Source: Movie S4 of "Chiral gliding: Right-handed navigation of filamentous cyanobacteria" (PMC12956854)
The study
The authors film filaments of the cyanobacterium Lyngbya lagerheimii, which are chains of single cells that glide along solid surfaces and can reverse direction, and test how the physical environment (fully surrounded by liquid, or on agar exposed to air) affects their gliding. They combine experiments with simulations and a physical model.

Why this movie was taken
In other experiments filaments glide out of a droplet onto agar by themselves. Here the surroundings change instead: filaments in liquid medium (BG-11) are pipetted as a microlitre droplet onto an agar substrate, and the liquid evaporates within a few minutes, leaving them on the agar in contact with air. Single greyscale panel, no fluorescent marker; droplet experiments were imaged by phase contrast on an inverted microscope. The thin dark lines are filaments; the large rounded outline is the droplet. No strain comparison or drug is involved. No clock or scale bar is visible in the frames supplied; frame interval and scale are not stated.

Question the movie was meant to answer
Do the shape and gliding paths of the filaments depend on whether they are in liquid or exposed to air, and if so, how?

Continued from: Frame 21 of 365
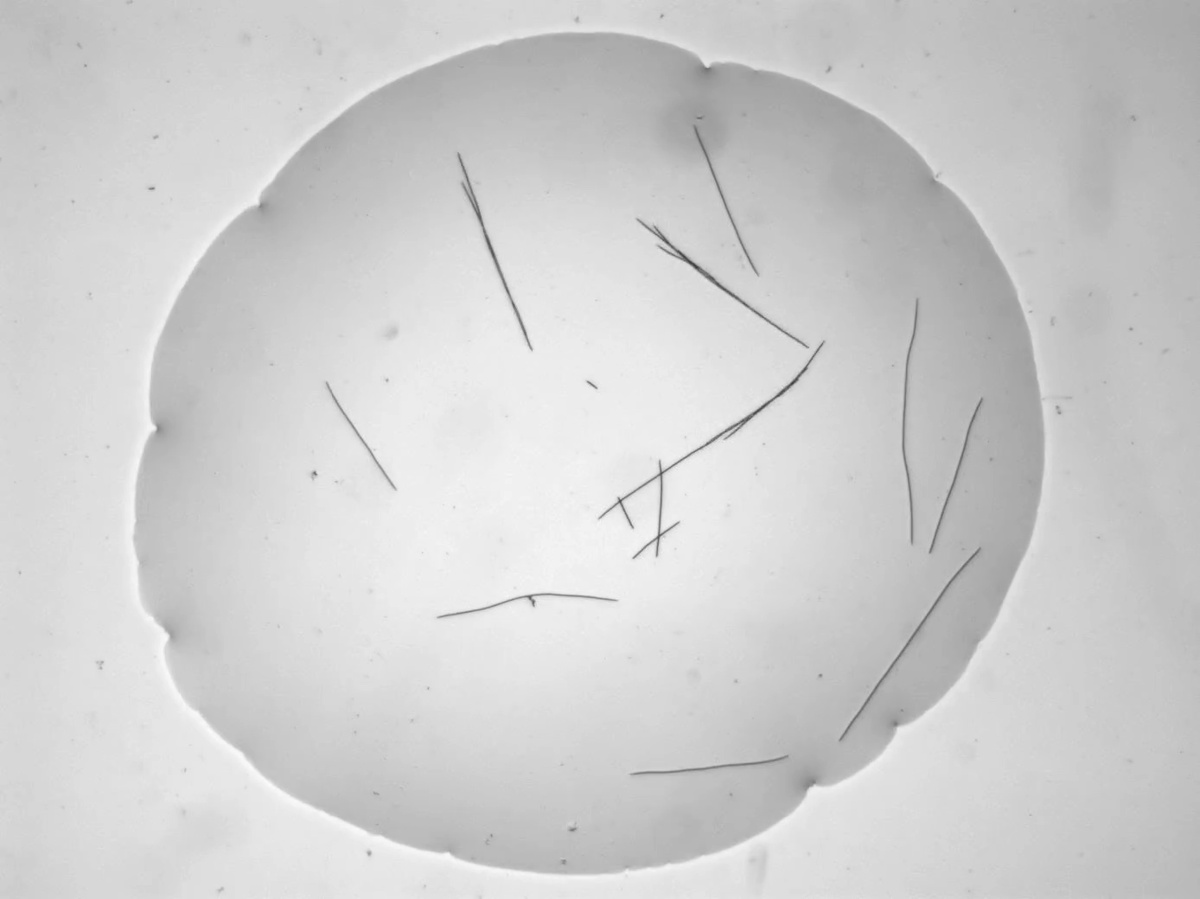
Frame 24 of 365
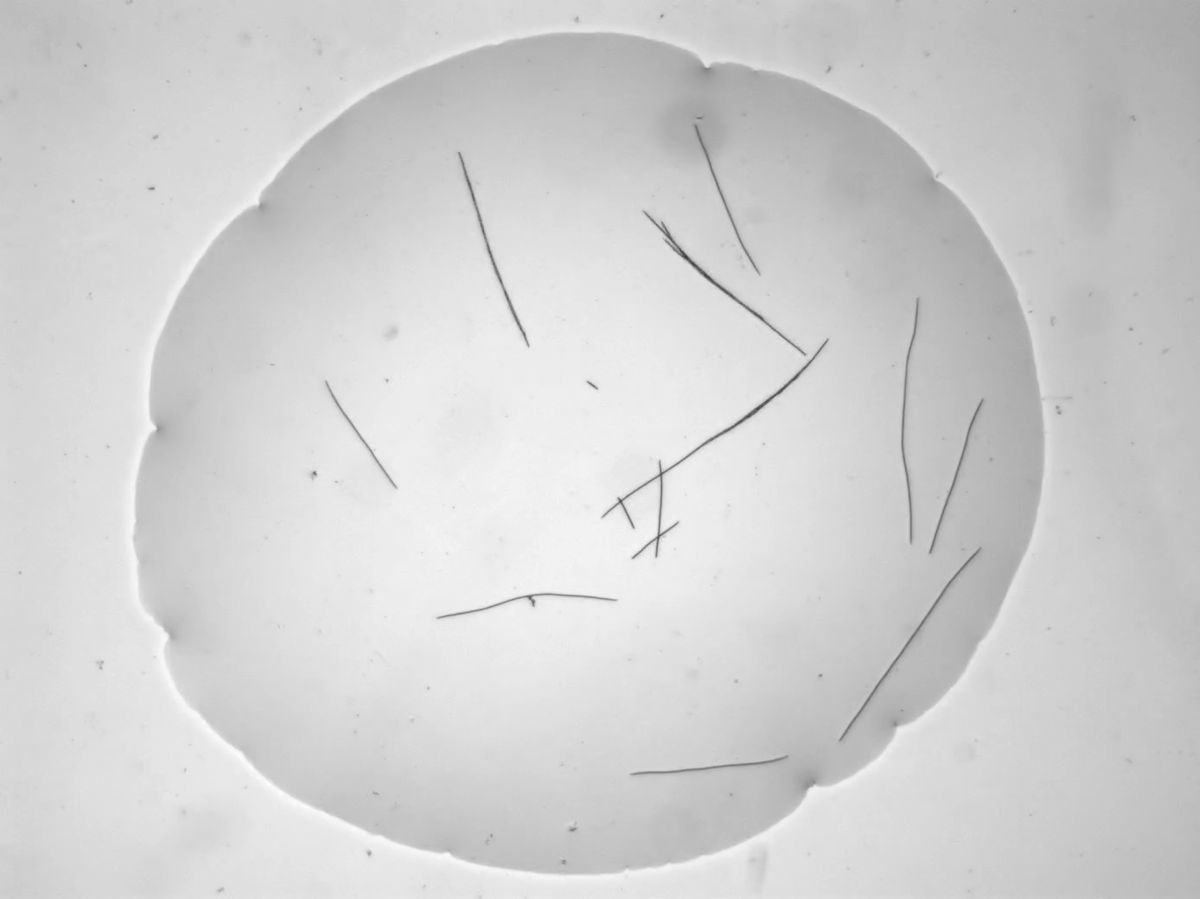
Peeled filament tips are rejoining their partners, so adhesion within these bundles is reversible while they are in liquid. The free tip on the convex side of the diagonal bundle closes back almost at once and stays closed. The bundle keeps a curve, but it is now gentler and spread over more of its length, as expected if rejoined partners redistribute the bending load. The whole diagonal also shifts slightly outward along its axis, consistent with net gliding. The open tip on the near-left bundle closes just as quickly, leaving a smooth, shallow bow.

Slime or surface polymers could hold the partners together, with bending elasticity helping to swing tips back, though neither can be seen directly. This refines the previous note: separation was a temporary release, not the bundle coming apart.

The central bundle again opens and partly closes while pivoting, its inner end shifting toward the diagonal. Single filaments near the rim and the droplet edge remain essentially unchanged, so the effect of air is still untested.

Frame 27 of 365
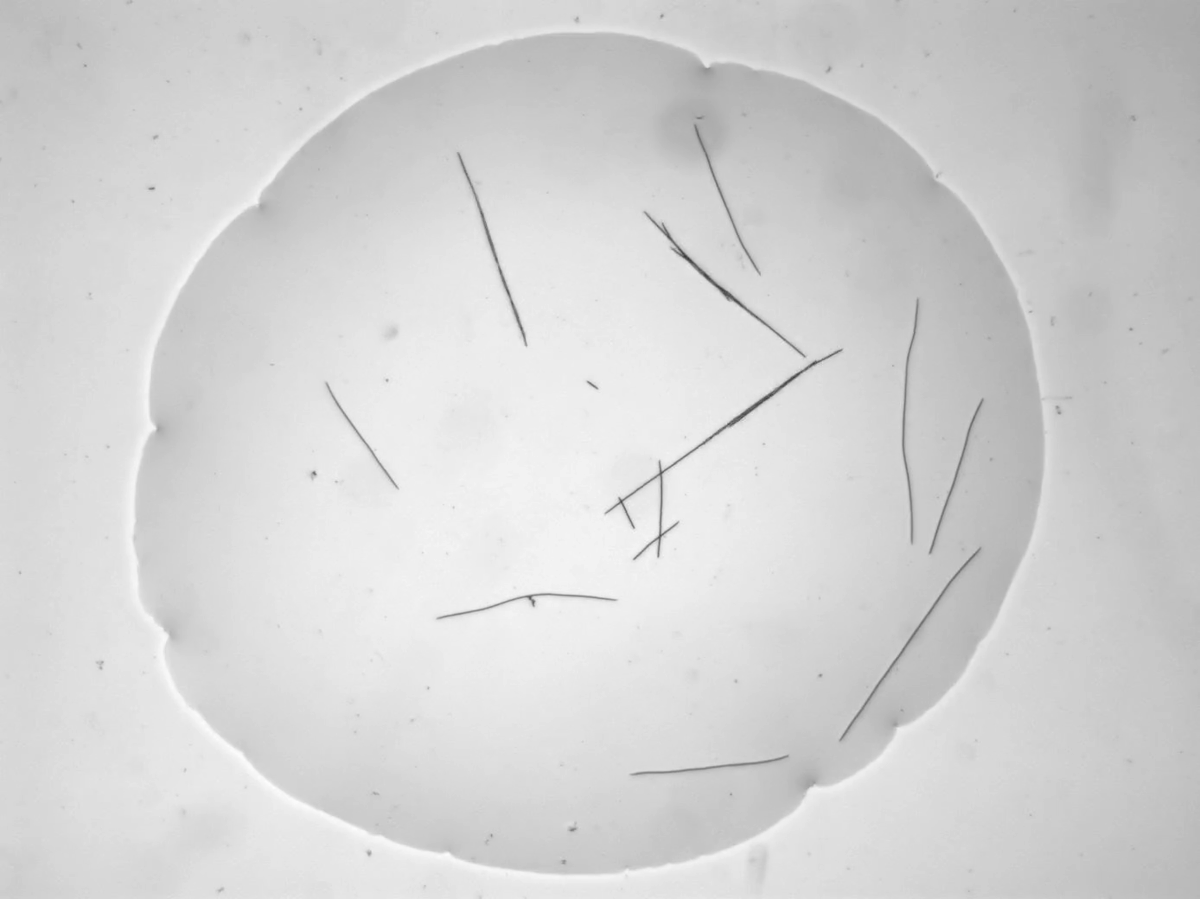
The diagonal bundle releases its stored bend, as an elastic chain would when a partner or contact lets go. Its curve tightens slightly at first, and the inner end of the central bundle comes up against its flank. Its middle then begins to straighten while the two bundles still meet, and finally the outer tip swings away and the bundle lies almost straight, with a small gap between them. The contact could therefore have held the bend briefly. Its inner end keeps creeping outward along the axis, so a little net gliding probably continues. A broader overlap and a small kink near the outer tip suggest that partners are also still sliding.

The central bundle peels open a new tip partway along its length, while its rearmost splayed tip slips toward the diagonal. Both ends could belong to one short filament sliding along longer partners, refining the earlier three-filament reading, though a fourth filament is possible. The near-left bundle also straightens. Rim-side filaments and the droplet edge hold, so this is still the liquid phase.

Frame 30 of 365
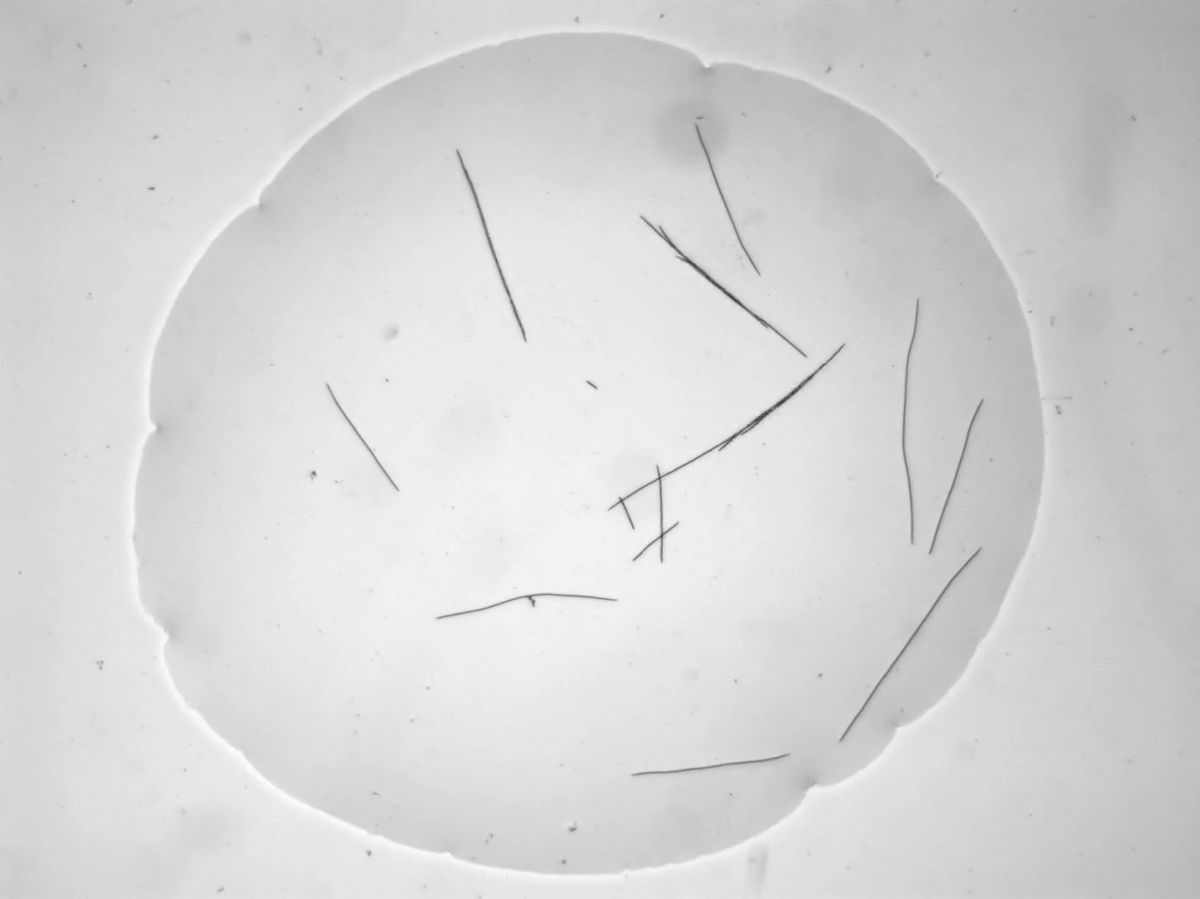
The diagonal bundle is loading up again within moments of straightening, and this time it bends in both directions. Its outer end first swings farther from the central bundle, leaving a shallow S-shape, then snaps back into a strong curve toward it. As it curves, two free tips peel from the convex side, suggesting at least three filaments. The curve then eases slightly while the tips stay partly open. An internal source of bending fits better than pulling from one fixed neighbour. Slipping of unequal, mutually sticking partners can change the sign of the shear, and a bent bundle rolling about its long axis would also swing from side to side. The bundle's inner end still creeps slowly along the axis, in the same direction as before.

The central bundle's internal tips open in turn. One stands out nearer the diagonal, then the one seen before, and then the nearer one again, while the rearmost splayed tip shifts little. The jump back and forth between two places fits two separate filament ends better than one end sliding, so more than one partner stops short of the bundle's inner end.

The short filament crossing the diagonal slips slightly lengthwise, probably gliding. The rim and its nearby filaments hold, so air exposure remains untested.

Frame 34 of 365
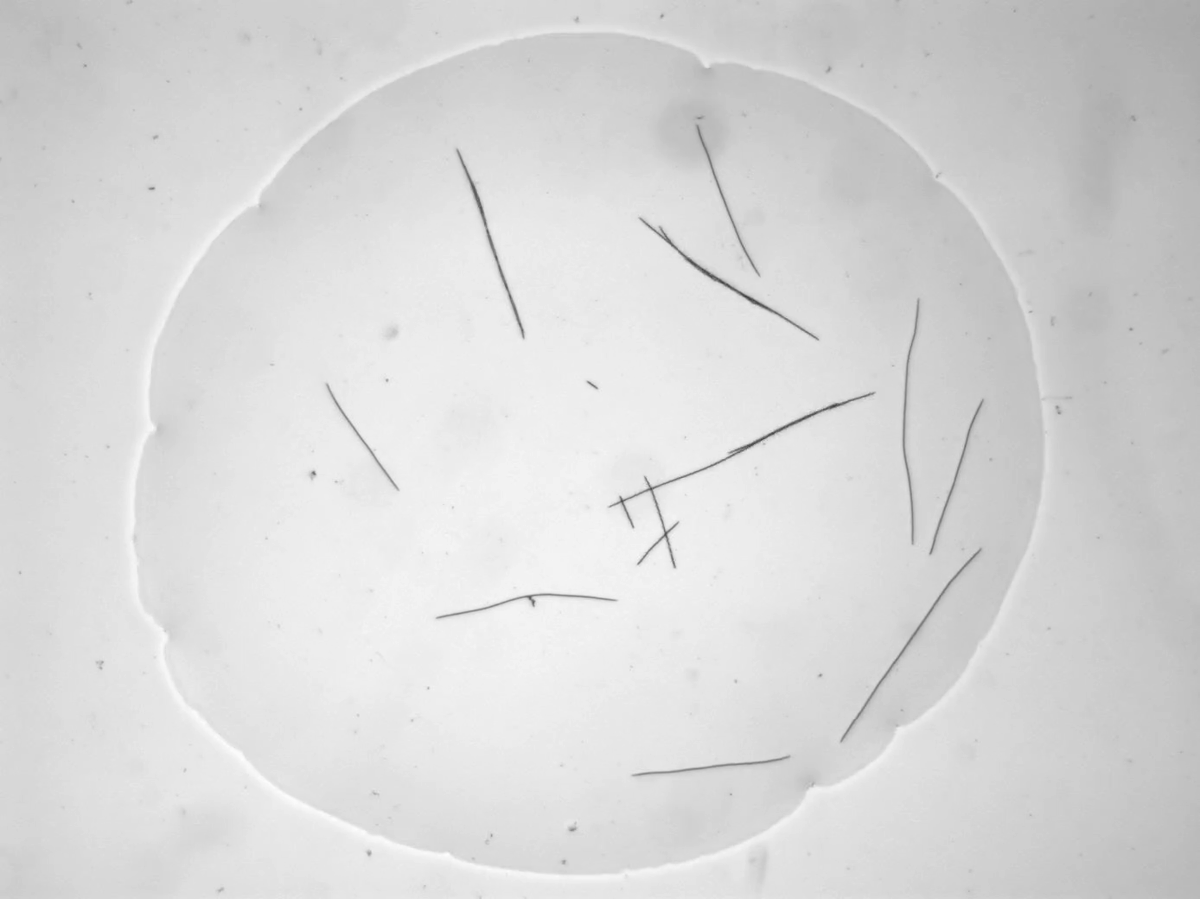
The diagonal bundle reverses its bend repeatedly, and its free tips change sides with it. Its outer end whips away from the central bundle into the opposite curve, partly returns to the first, then swings away again. The free tips on the old convex side close, and a tip later stands out on the other side, which has become convex, at much the same place along the bundle. Two causes fit. Adhering partners may slip and catch, so that adhesion fails on whichever side the bend loads. Or the bent bundle may be rolling about its long axis, carrying the same filament end from one side to the other; filaments of a related species rotate as they glide (PMC12286601). The frames are too far apart to separate these. The inner end stays nearly fixed, so the axial creep noted earlier has paused. The short filament crossing the diagonal turns mostly during the last swing, so drag at the contact again looks likely.

The central bundle's extra front tip and internal free end close. Its inner end moves more steadily away from the diagonal and a shallow bow develops. With a visible gap between the bundles, a source inside each bundle is simpler, though weak flow coupling is possible. Rim-side filaments and the droplet edge hold, so this is still behaviour in liquid.

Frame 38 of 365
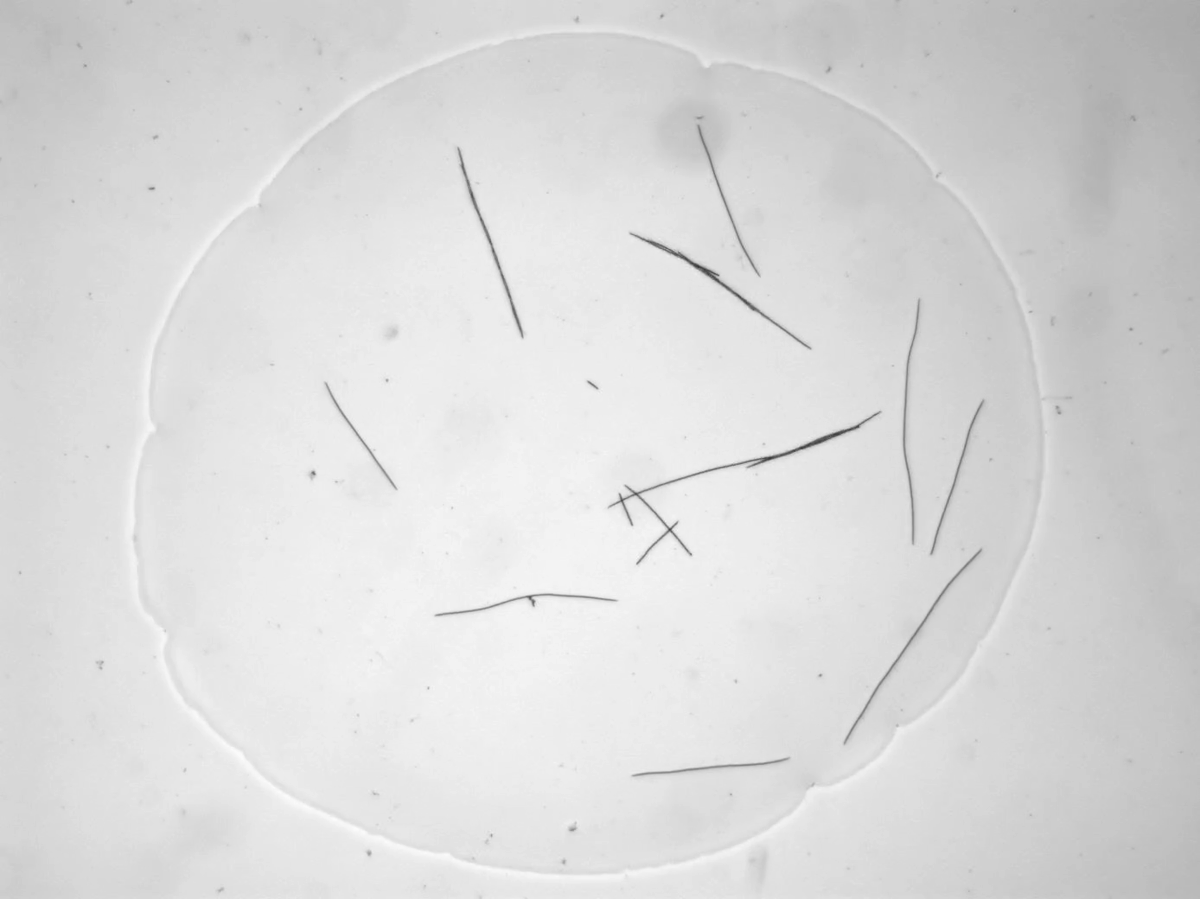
The droplet has been thinning steadily since the first frames, while the filaments inside still slip sideways easily. Its dark margin, which reports the steepness of the liquid surface, has faded continuously and is now gone, although the rim keeps its outline. The agar outside keeps a steady brightness, so evaporation flattening a pinned meniscus explains this better than a focus or lamp change.

The central bundle's bow reverses and it drifts mostly sideways toward the diagonal, so its inner end no longer moves away. Its extra front tip closes and another opens midway on the side that becomes convex, again fitting either adhesion failing where bending loads it or a rolling bundle. The diagonal swings further outward, then its outer tip curves back into an S. Its overlap shifts outward while its inner end stays fixed, better evidence that partners slide past each other.

The short filament turns about its crossing with the smaller one, which hardly moves. That corrects the earlier picture of the diagonal as its hinge: the diagonal crossing slides instead, though what drives the turn is unclear.

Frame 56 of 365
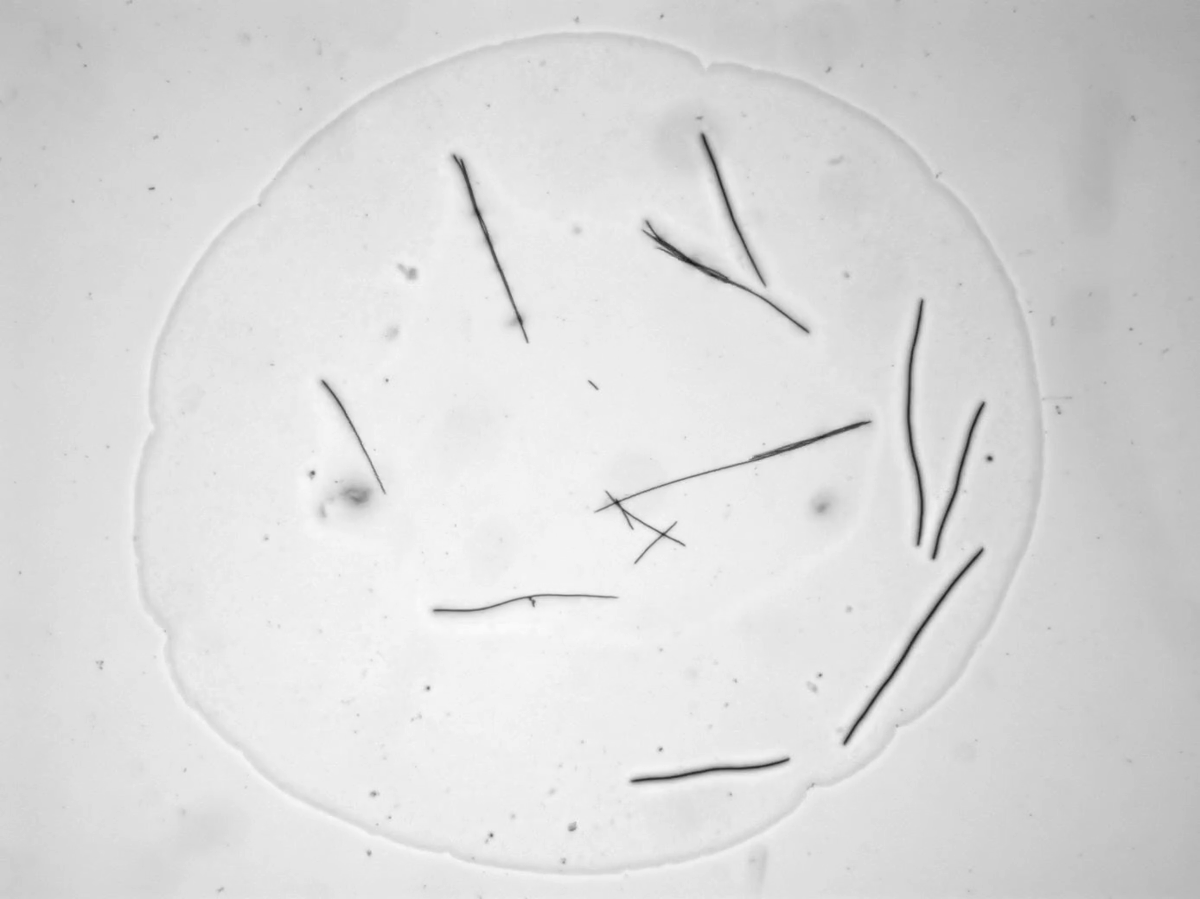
The liquid is now retreating across the filaments, so the air test begins. A faint front leaves the pinned rim and moves inward, so the rim no longer marks the liquid edge. Rim-side filaments darken first, then those further in. The apparent thickening is probably refraction at air and a meniscus clinging to each filament, not cell swelling.

The diagonal's wide swings die away early in this interval, well before the front reaches it. Thinning liquid alone may therefore already add drag or press the bundle to the agar, or its partners may simply have settled. It straightens while still immersed, and the short filament across its inner end finishes its turn.

Exposed single filaments mostly keep their position and gentle curvature, suggesting that drying holds them in place rather than reshaping them, although they moved little before. As the front reaches the left-hand single filament, its outer end darkens and stays put while its still-pale inner end swings sideways toward a settling clump of debris. Capillary drag, with the exposed part already anchored, would explain this. The central bundle fans into several tips, then bends and darkens as the front arrives, so sliding or rolling of its partners and capillary pull may both contribute. No sustained gliding in air is yet evident.

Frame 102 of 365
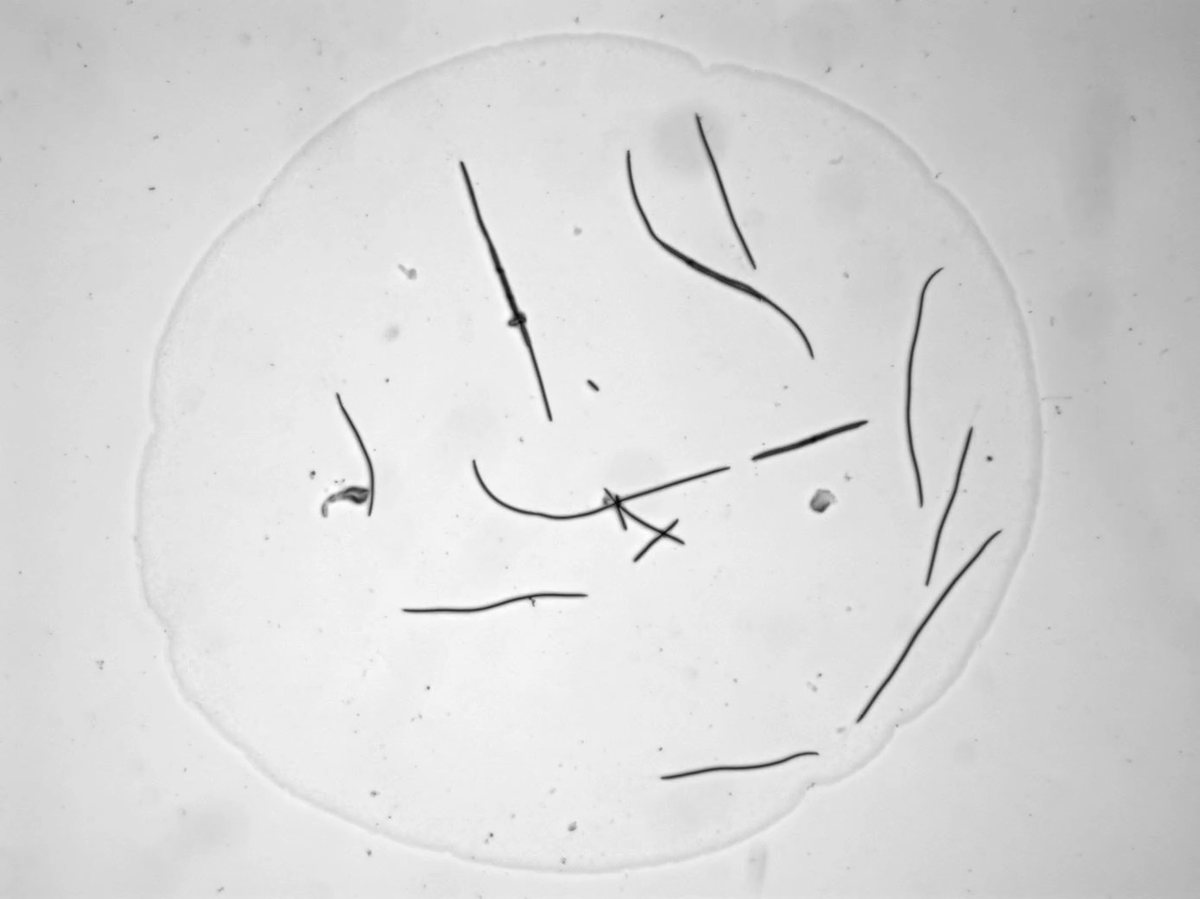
The filaments are now exposed to air and glide lengthwise along their own tracks, as expected if capillary forces in a residual film resist sideways motion but spare axial propulsion. The front clears the last filaments within a few frames of the previous view. The bundles' splayed tips zip together, the remaining filaments darken, and the small sideways shifts that had persisted in the thinning film stop almost at once. Gliding then becomes clear after a slow start, even in single filaments near the old rim. This revises my idea that drying simply holds filaments in place.

One long filament slides off the diagonal bundle, leaving its thick outer partners behind. Its tip steers into a hook while its body follows the same curve, so bending now records the path. The short filaments it crosses hardly move, unlike in liquid. The central bundle eventually lengthens at both ends, suggesting partners gliding in opposite directions.

The single filament beside it advances to touch it, then backs away along its track; the left-hand filament reverses too. Contact may trigger the first reversal, though coincidence is possible.

